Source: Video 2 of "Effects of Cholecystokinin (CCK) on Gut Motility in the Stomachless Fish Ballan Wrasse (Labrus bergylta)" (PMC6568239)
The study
The authors remove whole intestines from juvenile ballan wrasse, a fish without a stomach, keep them in aerated Ringer's solution at 14°C, film them by time lapse, and measure gut movements with and without the hormone CCK and blockers of its receptors.

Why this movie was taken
It is one example of motility in an empty intestine; the caption mentions no drug. Bottom panel: the backlit intestine, no fluorescent marker. The oral end is closed and tied, and the anal end is tied to a small weight. Top panel: a grey-scale spatio-temporal map made from the video. Horizontal is position along the gut, marked S1 (anterior bulbous), S2, S3 and S4 (hindgut), left to right; vertical is time, 0 to 300 s, downwards. Darker means a smaller diameter, lighter a larger one, relative to the average. Playback is 30 times real speed. No length scale is visible in the frames seen.

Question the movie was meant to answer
Does the diameter of the intestine change over time, where along its length, and do any changes stay in place or travel, and in which direction?

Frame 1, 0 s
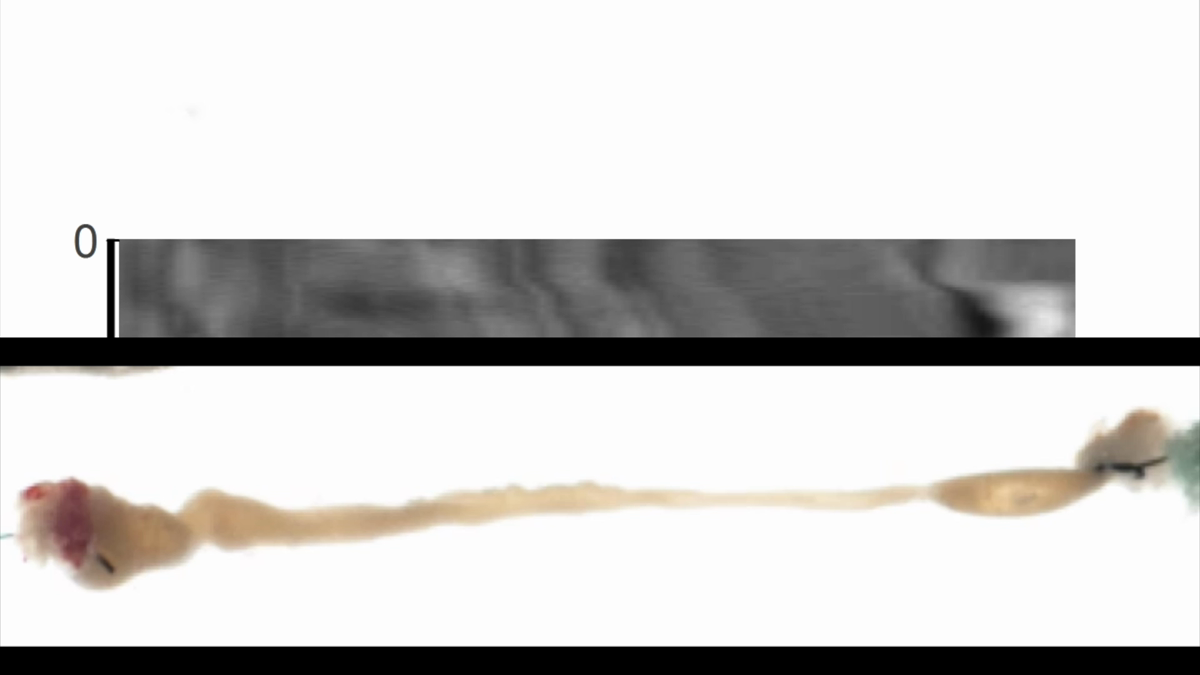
The isolated gut of a stomachless fish must store, mix and propel food with its own wall. In fish intestine generally, circular muscle narrows the tube and longitudinal muscle shortens it; interstitial cells of Cajal-like pacemakers and enteric neurons coordinate them, so movement can persist without the brain. Standing contractions mix contents, whereas contractions travelling analward propel them and oralward ones carry them back. The experiment asks which patterns this empty intestine produces. CCK, a gut hormone released by nutrients in other vertebrates, is the study's wider concern, but no drug is mentioned here.

At the start the wall already holds uneven calibre: the oral sac is wide, a tight waist separates it from the next swelling, the mid-intestine tapers to a slender tube, and the hindgut widens abruptly into a spindle. In this species the bulbous, S1, makes up about the first 39% of the gut (PMC7877642), so both the sac and the waist lie within it. The narrow junction before the hindgut is probably a sphincter region. One still cannot separate active tone from resting anatomy. The map, whose visible strip already extends beyond time zero, shows slanted bands in mid-gut, meaning that narrow places shift analward, either as travelling contractions or because the tissue itself is carried along. A darker patch in the distal half of S1 barely moves. Near the hindgut, a strong narrowing also drifts analward beside a widening.

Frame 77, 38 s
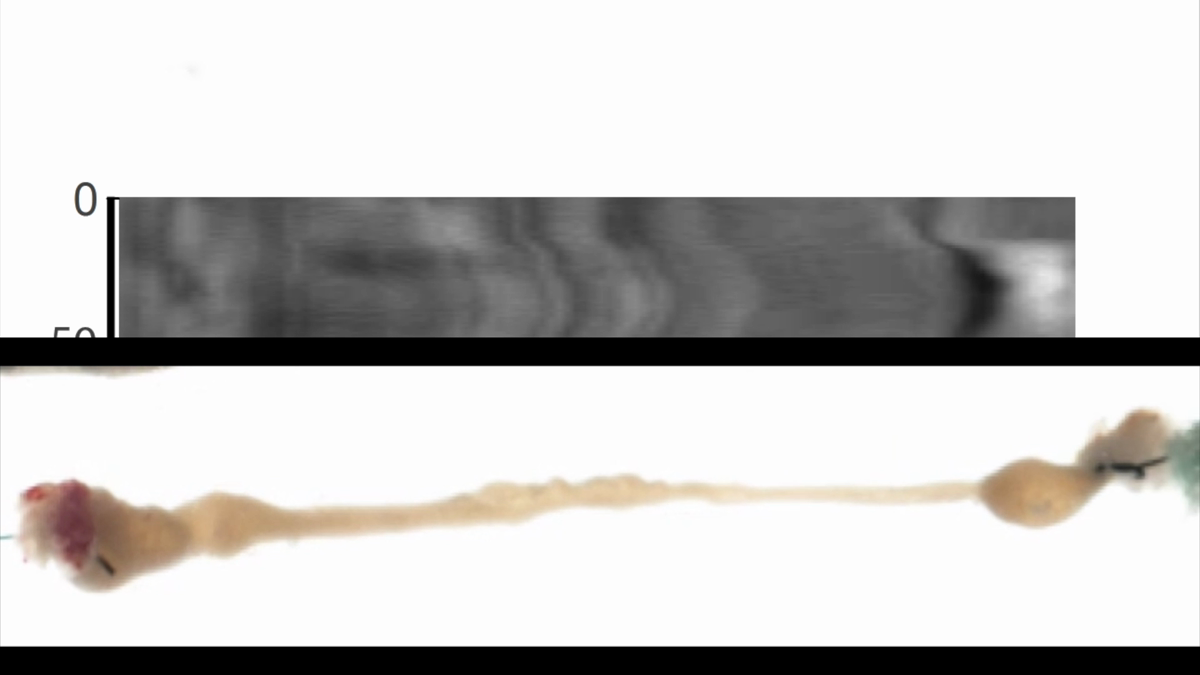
The hindgut shortens against its tied anal end and drags the rest of the tube toward it. Between about 13 and 30 s the spindle loses more than a third of its length and becomes a round bulb about one and a half times as wide, then stays nearly so to 38 s. Its longitudinal muscle probably contracts while trapped fluid, with no open exit, pushes the wall outward. The widening is somewhat more than shortening at constant volume should give, so a flattened spindle may also be rounding up. The junction narrows by about 9 s, with a small bulge gathering on its oral side, and both fade as the hindgut shortens; a sphincter ring may close just beforehand to limit backflow.

The mid-gut's surface folds move analward together, by about three quarters of the junction's shift, and keep their spacing roughly unchanged. The parallel slanted bands there therefore mostly record tissue being pulled, not travelling contractions, and part of the dark band by the hindgut is slender gut drawn into its former place. The map, which runs slightly ahead, shows these bands curving back oralward, as if the hindgut is about to relax.

In S1, a stretch of the distal tube narrows within a second or two near 17 s and is slimmest at about 23 s. The waist behind the oral sac shifts slightly analward, tightens most near 32 s and then softens. Both look like local circular contractions that largely stay in place.

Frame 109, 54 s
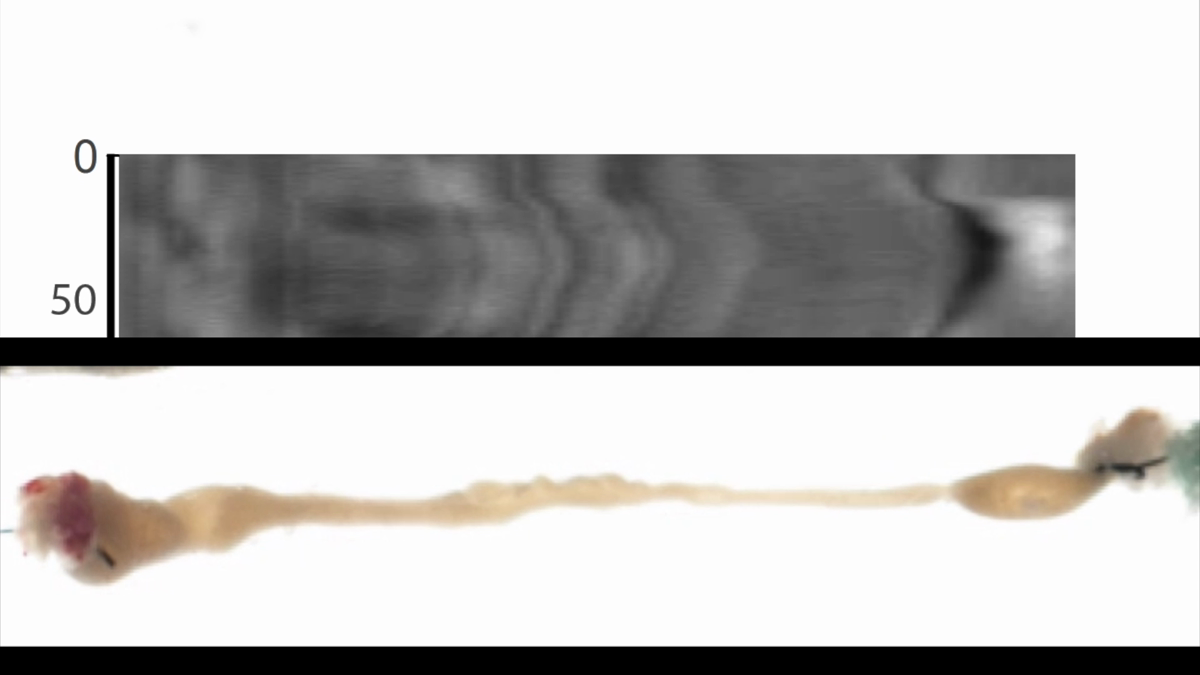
The hindgut relaxes and lengthens again, letting the tissue it had pulled analward slide back toward the mouth. Its round bulb becomes a slimmer spindle as the junction moves steadily oralward, confirming the relaxation the map foreshadowed. Diameter falls as length rises, as expected if much the same fluid stays trapped while longitudinal muscle lets go; circular muscle squeezing the bulb could add to it. The mid-gut folds follow over a shorter distance, consistent with elastic recoil of the stretched tube rather than a retrograde contraction wave. The map's abrupt hindgut widening and gradual fading suggest rapid activation followed by slower relaxation.

Anteriorly, the waist keeps loosening: it drifts slightly analward and is only a shallow dent from about 42 s, while the swelling beyond it broadens and merges more smoothly with the oral sac by 54 s. This probably reflects local circular muscle relaxing and fluid spreading across the waist, though no flow is visible. Distal S1 stays slender. No contraction travels the whole intestine, so the two ends appear to act separately.

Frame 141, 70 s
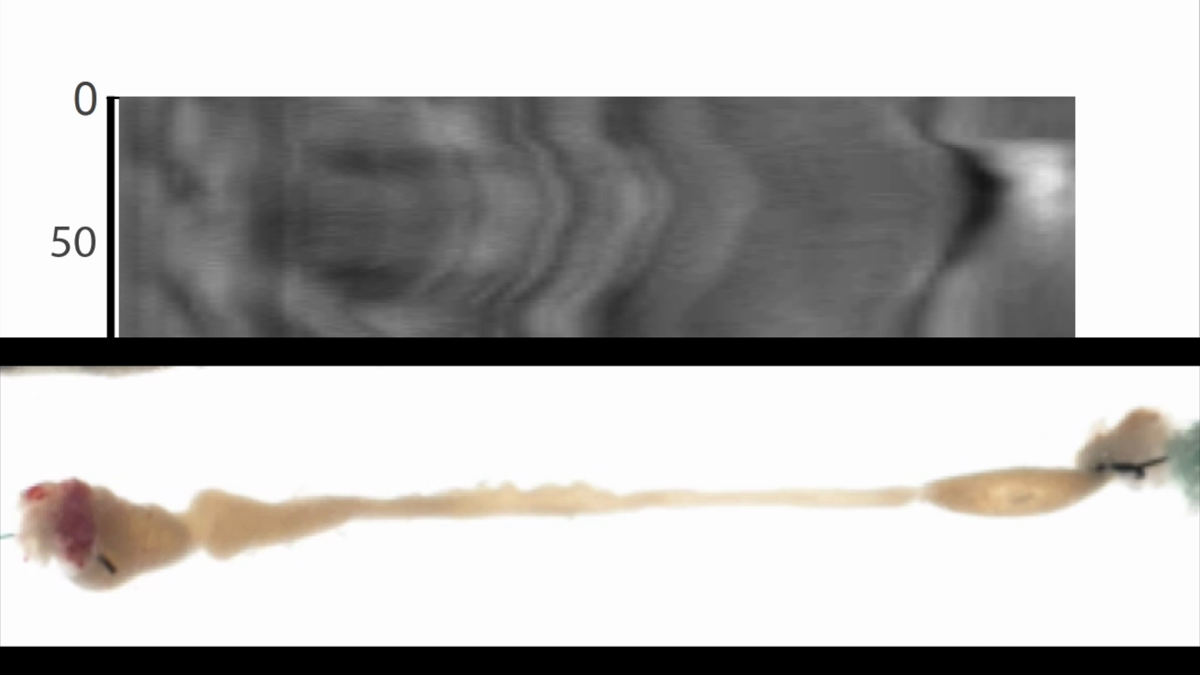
The anterior gut now combines a standing contraction in distal S1 with a new ring that creeps analward. From about 57 s the slender distal half of S1 narrows further along much of its length, is slimmest near 64 s and reopens only after about 70 s. The swelling nearer the oral sac grows fuller until about 62 s, so this squeeze probably pushes some fluid back oralward.

The broad join seen at 54 s between the oral sac and that swelling then pinches into a tight waist by 70 s, most sharply in the last few seconds, while the waist shifts slightly toward the hindgut. Circular muscle is probably being recruited ring by ring, because the mid-gut folds slide oralward over the same period and passive dragging would not carry the waist the other way. Just ahead of the ring the wall widens into a taper, probably as fluid is displaced into it. The map agrees, with a slanted dark band and a lighter one spreading analward ahead of it. This anterior contraction therefore travels, but only locally. It tightens about 40 s after the waist seen at 32 s.

The hindgut keeps lengthening and slimming, but its junction slows, so relaxation is nearing its end. It gives no visible answer yet to the anterior contraction.

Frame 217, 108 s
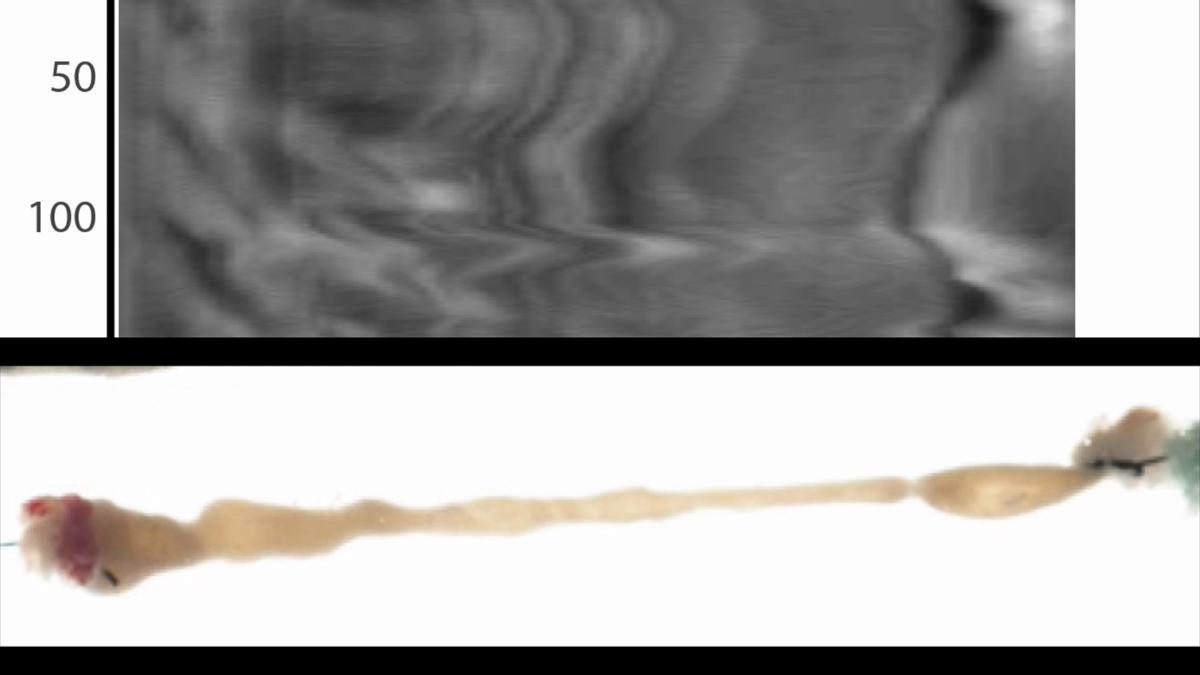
The anterior gut appears to drive trapped fluid through distal S1 into the mid-gut, so the local contraction seen at 70 s gives way to a longer-range analward displacement. The waist creeps on until about 82 s and fades as distal S1 fills into a fuller, bent tube, roundest near 93 to 96 s. At about 97 to 99 s that pouch narrows abruptly to a neck, leaving a small hump that moves analward, and a fresh waist begins behind the oral sac. Between 102 and 108 s S2 broadens and its surface folds flatten, as expected if fluid suddenly stretches a slack wall. Circular contraction upstream is the probable driving force; reflex relaxation ahead cannot be separated from passive filling.

The S2 folds also surge analward, much farther than the junction moves, so hindgut traction alone cannot carry them. The wall between them and the junction shortens and thickens, through longitudinal contraction there, compression from the filling gut, or both. The map's light band sweeping analward near 100 s therefore mixes filling with tissue movement.

The hindgut rests until about 104 s with a tight junction. A bulge gathers on the oral side from about 99 s; the ring then opens and the hindgut starts to shorten at 105 to 106 s. Stretch or enteric nerves might link the two ends, and some fluid could cross, but one coincidence proves neither.

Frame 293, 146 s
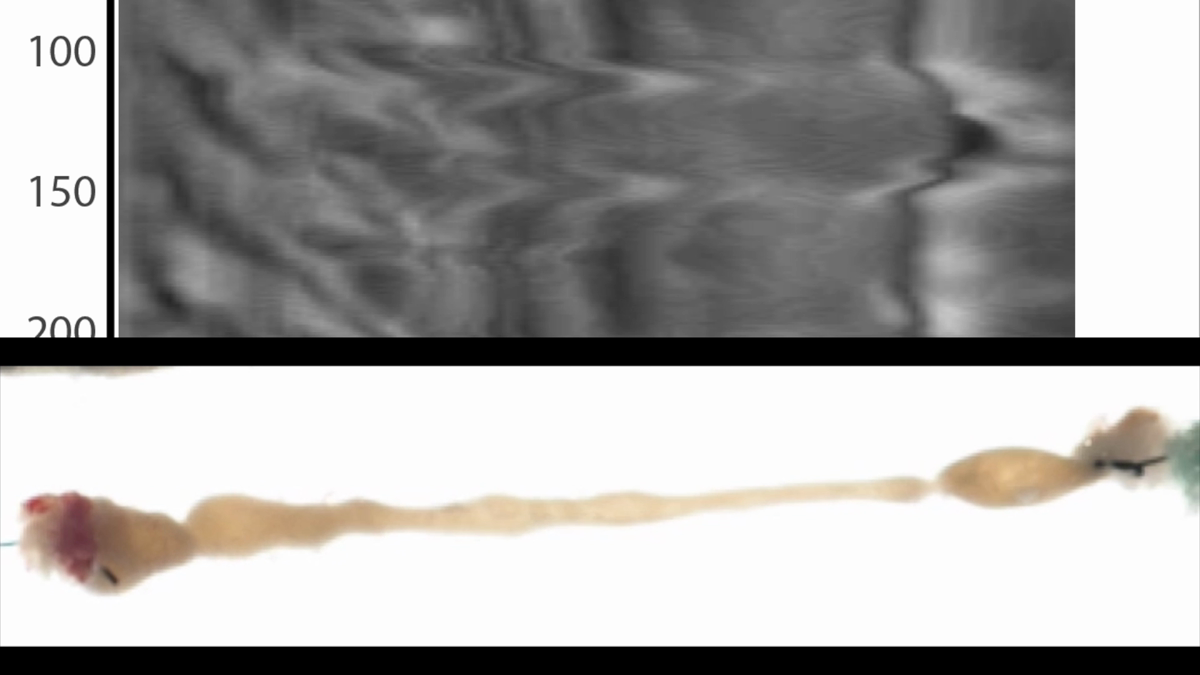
The hindgut completes a second shortening cycle, this time in steps and with a faster release. It draws up until about 117 s, pauses, then shortens again to a compact bulb at 131 s. It re-lengthens between about 134 and 140 s and then pauses with only part of its length regained. Rapid activation followed by slow relaxation is therefore not its rule. Longitudinal muscle probably drives the shortening. The hindgut also rolls about its long axis, carrying a mark on its wall to one edge by 131 s, so some of its slimming near 135 to 139 s may be a change of face rather than emptying. As it releases, the junction becomes more sharply pinched and a bulge forms on its oral side, moving with it; this does not show backflow.

The mid-gut does not simply follow the hindgut. The S2 folds slide oralward from 111 to 121 s while the junction still moves or is held analward, and after 141 s they move analward while the junction has turned oralward overall. The slender wall between stretches and then shortens and thickens, so longitudinal muscle there probably contributes, with recoil as the alternative.

In S1 the ring contraction travels: the waist behind the oral sac is tightest near 114 s, moves analward and fades by about 129 s, while a fresh one forms near its starting place by 135 s. Between these, distal S1 narrows in place, slimmest near 139 s. Circular muscle probably repeats this cycle, while fluid moves between the rings.

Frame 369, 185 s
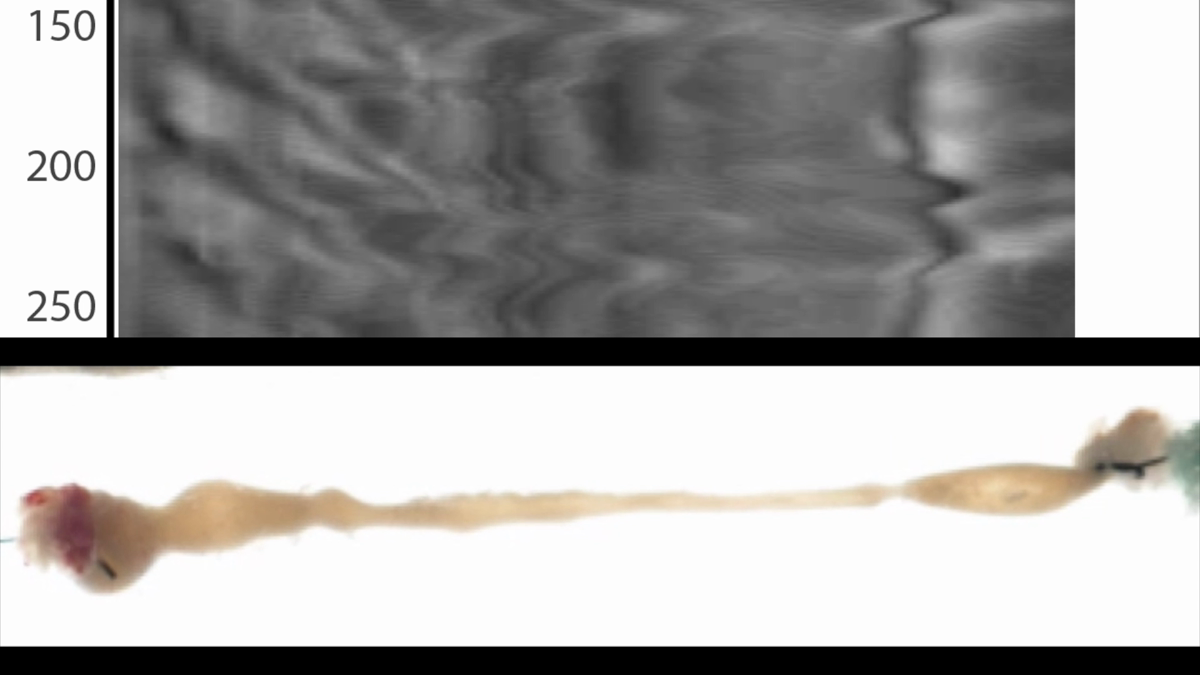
The anterior gut now sends a peristaltic wave analward along S1 while the hindgut's length stays nearly constant. The waist behind the oral sac drifts slowly until about 159 s, then travels down S1 with a swelling ahead of it, and by 178 to 185 s a fresh waist has formed behind, near where the first began. The hindgut finishes lengthening by about 153 s and its junction then barely moves, so dragging cannot explain this progress; circular muscle is probably recruited ring by ring. The waist has been tightest at about 32, 71, 114 and 150 s, so it repeats roughly every 40 s. Distal S1 also narrows in place each cycle, most recently near 183 s. Such a rhythm suggests a pacemaker, which in other guts comes from interstitial cells of Cajal.

The mid-gut slims as its folds slide back, and keeps a standing narrowing on the map. From about 168 s the hindgut itself broadens at nearly unchanged length, first at its oral end and then, by 185 s, nearer its anal end. Fluid may have crossed the junction, but the junction stays thin throughout, so circular relaxation, fluid shifting within the hindgut or rolling of the spindle are equally possible. By 185 s a slight bulge sits just oral to the junction. The map, running ahead, shows the hindgut shortening soon afterward, which fits distension-triggered contraction without proving it.

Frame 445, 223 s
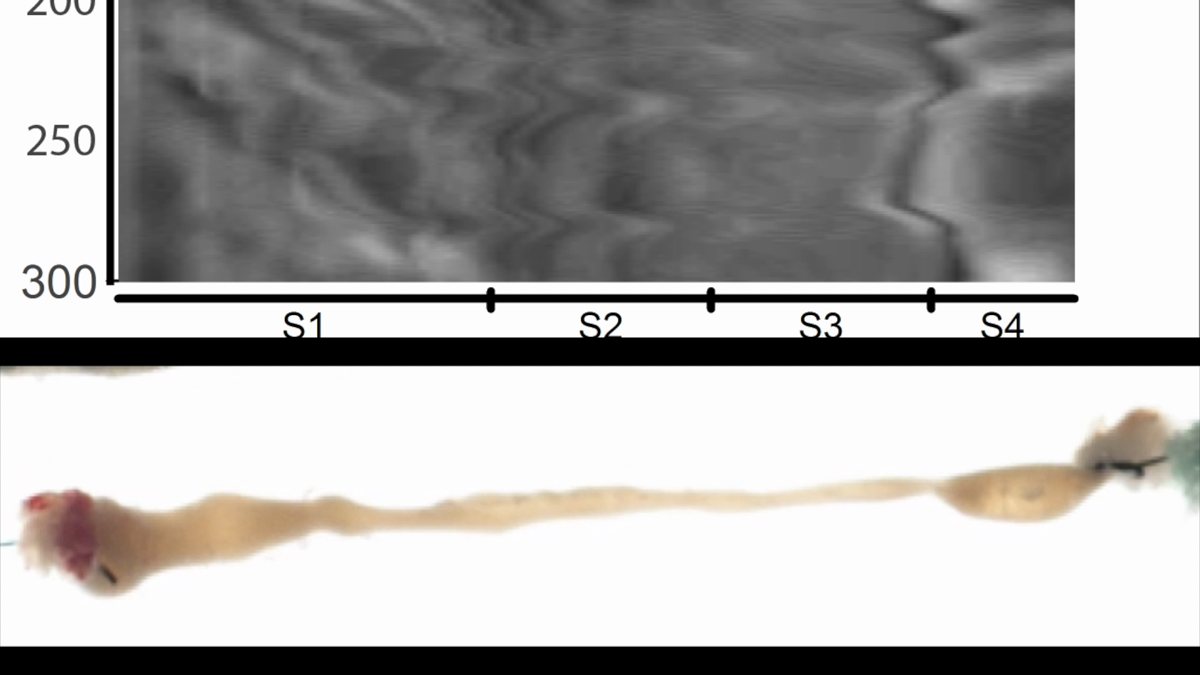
The anterior gut completes another peristaltic cycle while the hindgut shortens twice in quick succession. The tight waist behind the oral sac peaks near 189 s, moves analward and softens by about 198 s, and the wall behind it widens, probably as circular muscle relaxes and fluid returns. The contraction and the swelling ahead keep travelling along S1, even when the hindgut re-lengthens near 216 s and the mid-gut folds hardly move, so dragging cannot explain them. By 223 s a new, weaker waist has formed and distal S1 has narrowed in place again, supporting a rhythm near 40 s.

The small bulge oral to the junction is largest at about 192 s, drifts toward the junction and flattens by about 200 s. The hindgut slims rather than widens over the same seconds, so its transfer into the hindgut is not supported. The hindgut starts to shorten only then, at about 201 s: it draws into a short, bent bulb by 209 s, partly lengthens by 216 s and shortens again by 223 s, perhaps through repeated longitudinal bursts.

The mid-gut folds are pulled analward with the first burst, but do not slide back when the hindgut re-lengthens. The slender tube between them shortens instead and then thickens, so passive pulling explains only part of the map's zigzags.

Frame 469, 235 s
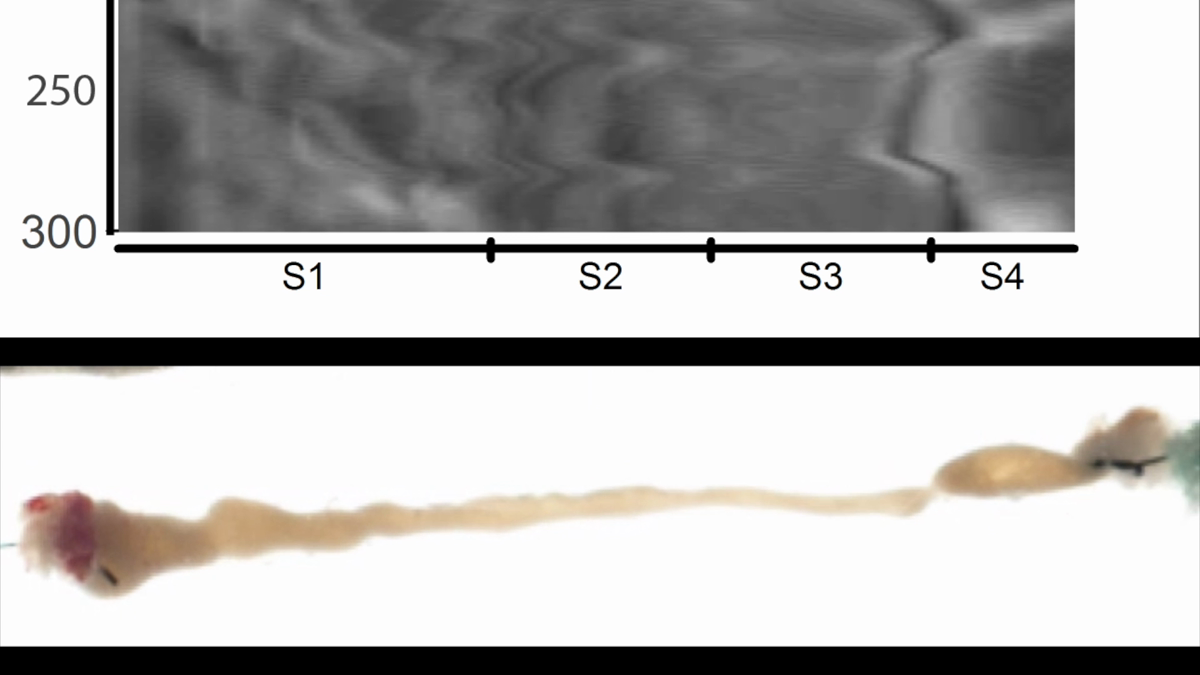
The anterior gut launches a fresh ring contraction while the hindgut ends its shortening and begins to release. A waist tightens just behind the oral sac from about 225 s and is sharp by 229 to 235 s, leaving a steep shoulder on the swelling beyond. It is tightest near 231 s, about 42 s after the tightest moment of the previous waist, so the rhythm of about 40 s holds. Farther along S1, the older small swelling keeps moving analward, faster than the nearby mid-gut folds, and the thin wall ahead fills out, probably with fluid pushed from upstream.

The hindgut stays short and plump until about 231 s, then slims and lengthens within 4 s, tilting and rolling about its long axis as it does so; part of its slimming is therefore a change of face. From about 230 to 235 s the junction moves oralward while the S2 folds move analward, so the slender gut between them shortens from both ends by about 15%, thickens, and bends just oral to the junction. Recoil of the hindgut alone would not draw the folds analward; longitudinal contraction of this tube, or pressure from the filling gut upstream, probably adds to it. Brief backflow would also fit the map's light streak there, but gathering of the wall explains it without any flow. The map shows this relaxation lasting until about 270 s.

